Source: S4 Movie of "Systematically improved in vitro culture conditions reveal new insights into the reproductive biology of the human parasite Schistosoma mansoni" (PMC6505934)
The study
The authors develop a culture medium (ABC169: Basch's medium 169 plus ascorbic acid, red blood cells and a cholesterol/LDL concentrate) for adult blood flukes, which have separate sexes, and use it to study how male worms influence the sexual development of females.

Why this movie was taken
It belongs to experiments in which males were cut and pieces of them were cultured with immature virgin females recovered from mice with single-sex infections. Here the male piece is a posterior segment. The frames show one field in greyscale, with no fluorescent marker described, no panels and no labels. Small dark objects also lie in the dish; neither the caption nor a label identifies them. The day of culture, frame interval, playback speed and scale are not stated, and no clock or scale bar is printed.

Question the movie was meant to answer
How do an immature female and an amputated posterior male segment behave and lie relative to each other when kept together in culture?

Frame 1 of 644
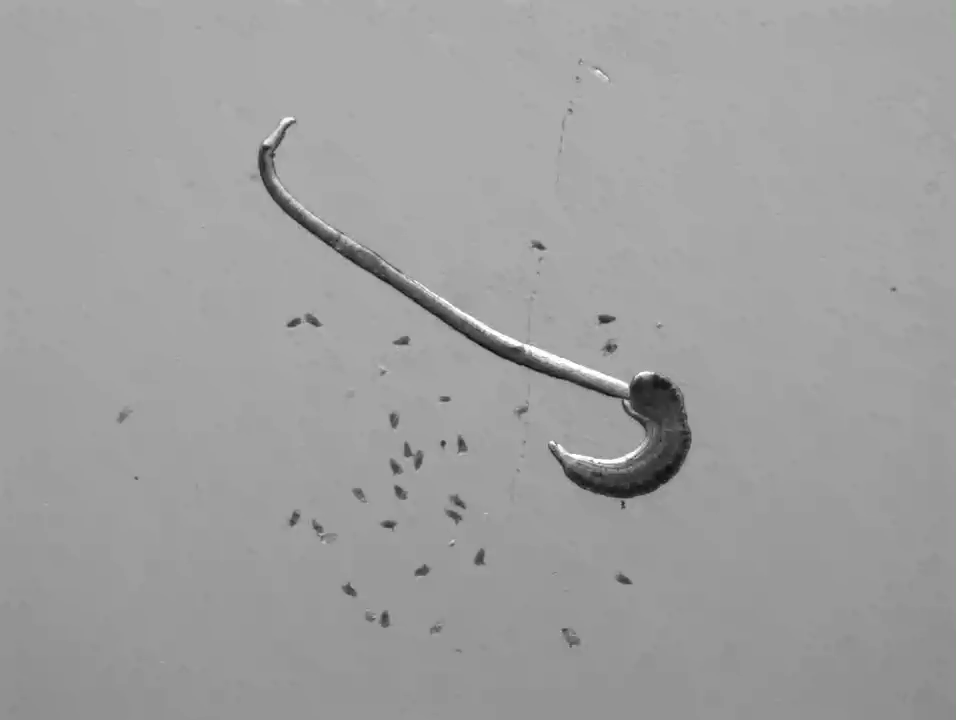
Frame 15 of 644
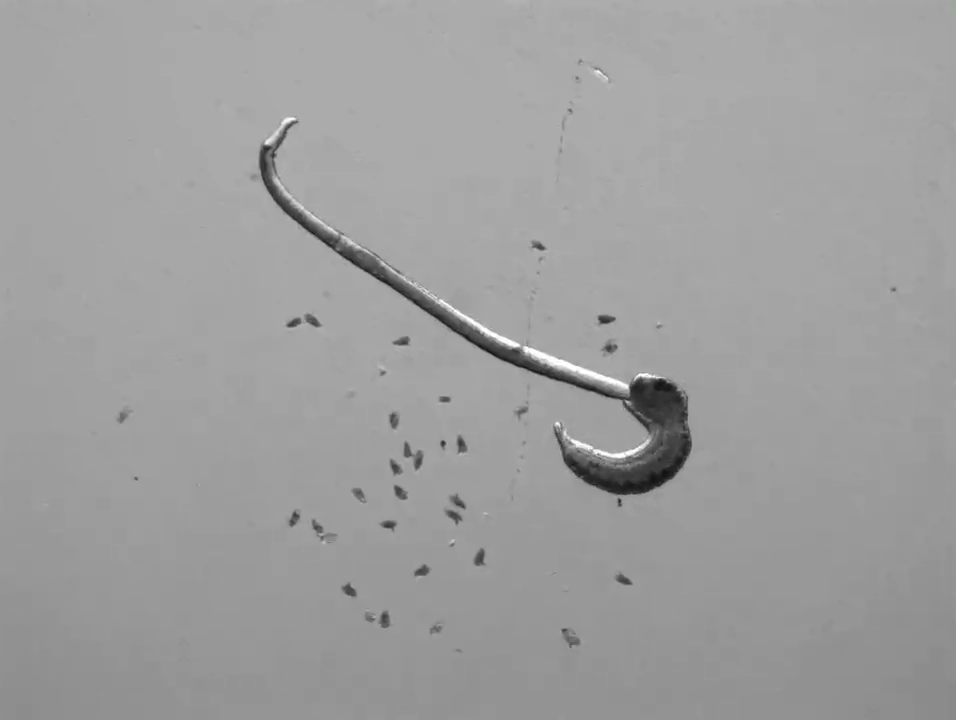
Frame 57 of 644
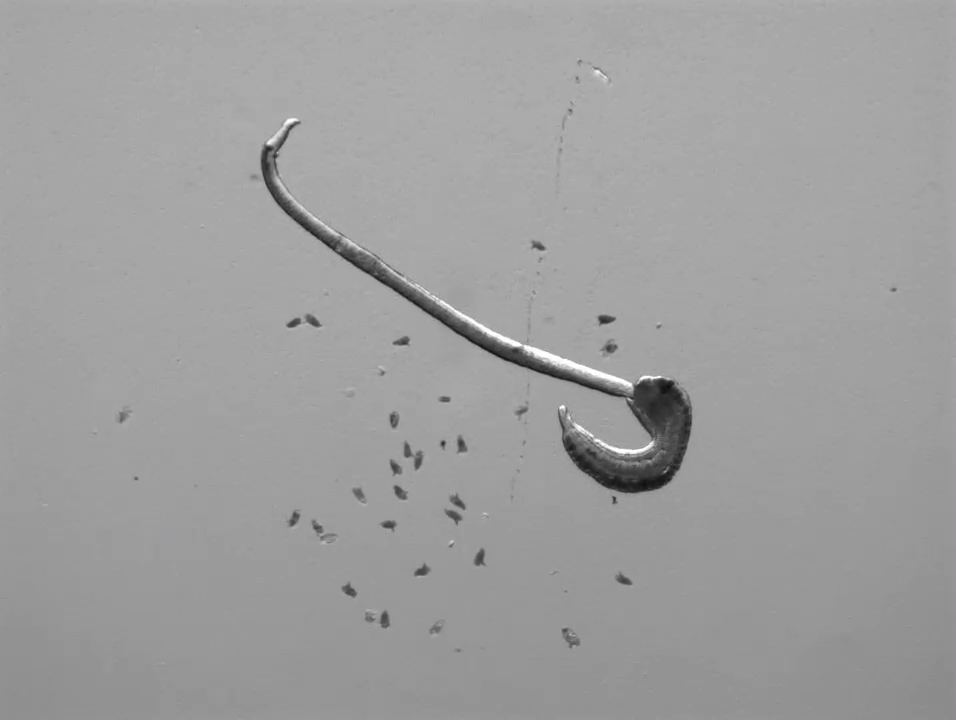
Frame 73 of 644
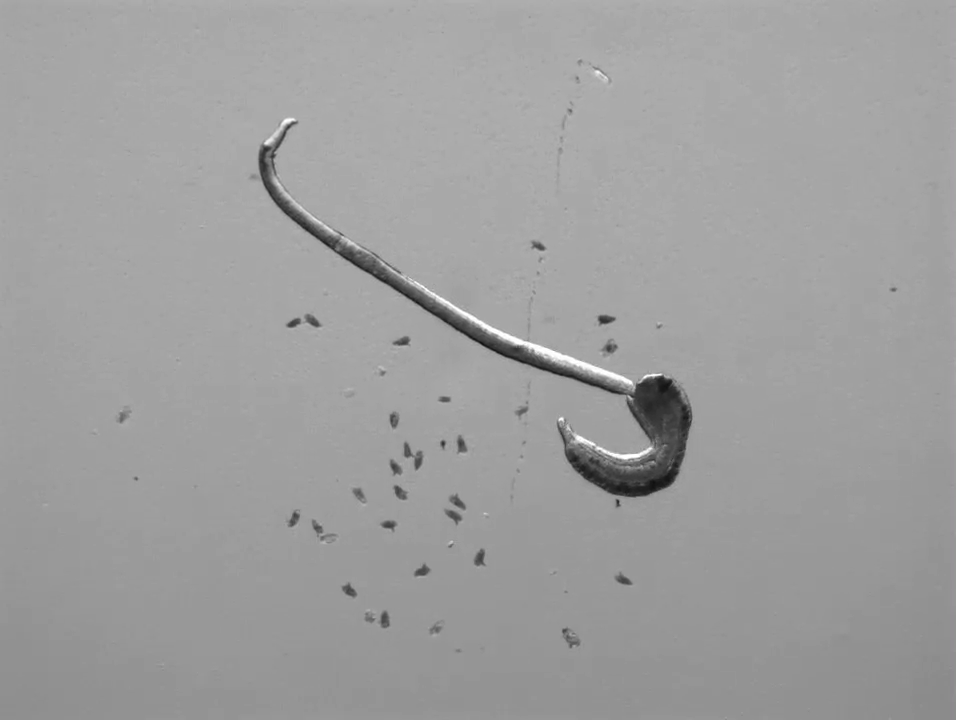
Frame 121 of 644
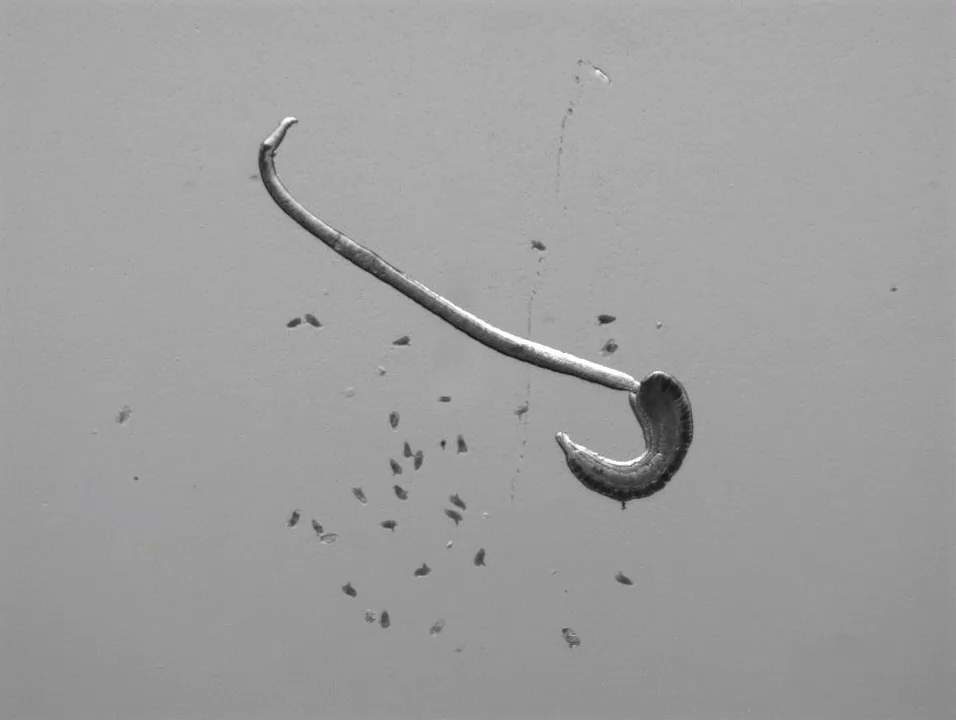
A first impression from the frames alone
Spined, egg-sized bodies lie beside a reportedly virgin female held only by a posterior male segment. Frames: about two dozen compact bodies of similar size lie still on the dish. Several carry a side spine, and their number does not visibly rise. Established: a lateral spine marks S. mansoni eggs, and virgin females from single-sex infections do not normally lay. Inference: if these are hers, contact with a piece presumably lacking head ganglia and testes was enough for vitelline development and egg assembly, without sperm. That would separate the contact signal from both the male's brain and insemination. Carry-over from other worms in the dish is a serious alternative, because no laying is filmed.

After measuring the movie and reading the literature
Virgin fluke lays empty eggs beside male fragment
The small spined bodies around a virgin female fluke held by a male tail piece are very probably eggs, and the paper already reports that females held only by such pieces lay normal-looking eggs in which no developing embryo was found.

What cannot be tested comes first: this movie films no laying, shows no egg contents, and does not say how many worms shared the dish. The other three movies have no segment-paired female and no egg-free control.

Female blood flukes mature only while held by a male, and virgins do not normally lay (established). The reader saw spined bodies beside a virgin female gripped by a male tail piece and asked whether that contact alone made her lay.

The bodies are real. Of 30 compact objects, 22 have a whole egg outline, 4 more are pale or degraded eggs or shells, and 4 are debris or unclear; 13 of 30 show a clear side spine (scored by eye). Candidates stay at 28-30 per frame. A start-versus-end comparison finds change only along the moving worms, while a pasted test egg is detected. My first explanation of the 27-versus-30 difference was wrong: two touching pairs crossed a length cut-off, and two other extras lie at the worms' edges. Fig 4A of the paper is the same pair in the same dish; five landmarks register, and its scale bar gives a median length near 112 um for 20 egg-like bodies. Size, outline and spine fit S. mansoni eggs, as in S1 Movie.

The source paper already reports the finding. Females cultured with posterior segments laid morphologically normal eggs (Fig 4C), with vitellaria developed only where the segment touched (Fig 4B). Those eggs had no dividing embryo (n > 500) and the females no differentiated oocytes (n = 41). Longer headless, castrated pieces covering most of the female gave embryos in 273 of 602 eggs and rare miracidia. Their nuclei were mostly, though not all, haploid (S5 Fig). The reader's wider point, that neither the male's head nor sperm is needed, is therefore the paper's own; for the short segment it extends only to eggs without developing embryos.

Carry-over from mature worms is not excluded by the movie. It is unlikely given single-sex infections, rinsing and the lack of embryos in the paper's series. That this individual laid these eggs is inferred, at about 70%. The nature of the signal is untested here.

The nearest paper opened is the source itself. Others opened concern intact males or a male pheromone. Popiel and Basch's segment study was not available. Verdict: observation confirmed, interpretation supported for the treatment, already in the source paper; only a rough egg count in one dish remains.

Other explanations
(1) Another segment-paired female in the same well laid them. For: eggs are scattered up to hundreds of px away, no laying seen, worms per well unstated. Against: most cluster near this pair. About 18%; same biology. (2) Carry-over from mature, fertilised worms. For: the movie alone cannot exclude it, and the file has no egg-free start. Against: females from single-sex infections, worms rinsed several times; eggs of this treatment had no embryos, n > 500 in 4 experiments, though these particular eggs were not tested. About 8%. (3) Not eggs. For: 4 of 30 are debris or unclear. Against for the rest: repeated spine, uniform length, present in the separate still Fig 4A. About 3%. (4) Virgin laying without any male. Against: no red vitelline label without a male in ABC169, Fig 3A; no no-male egg count was found in the passages read. About 2%.

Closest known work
Nearest, opened: PMC6505934 itself: same pair, treatment and result, with egg contents tested as well. Left as new: nothing beyond a rough egg count in one dish. PMC10918852 (opened, passages): virgin S. japonicum lay after pairing with males in modified medium, and BATT is tried on virgins; different species and no male segments in the passages read. PMC10252128 (opened, passages): eggs from S. mansoni females re-paired with intact males; cites Popiel and Basch 1984 on worm segments but pairs no segments in the passages read. PMC12965309 (opened, passages): pheromone BATT matures virgin females and they lay; chemical signal, no segments. Popiel and Basch 1984 itself was not opened (none found in PMC); the source says segments induced vitelline development only where they touched, and whether eggs were laid was not read.

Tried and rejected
Laying during the movie on open dish: not found; the pasted-egg control was found. My first account of the count difference was wrong and is corrected. All bodies being eggs: rejected, 4 of 30 are debris or unclear. Debris or compression for the rest: rejected. Controls in other movies: none. 'Contact signal separated from brain and insemination' as a new inference: it is the paper's conclusion, from larger castrated segments.

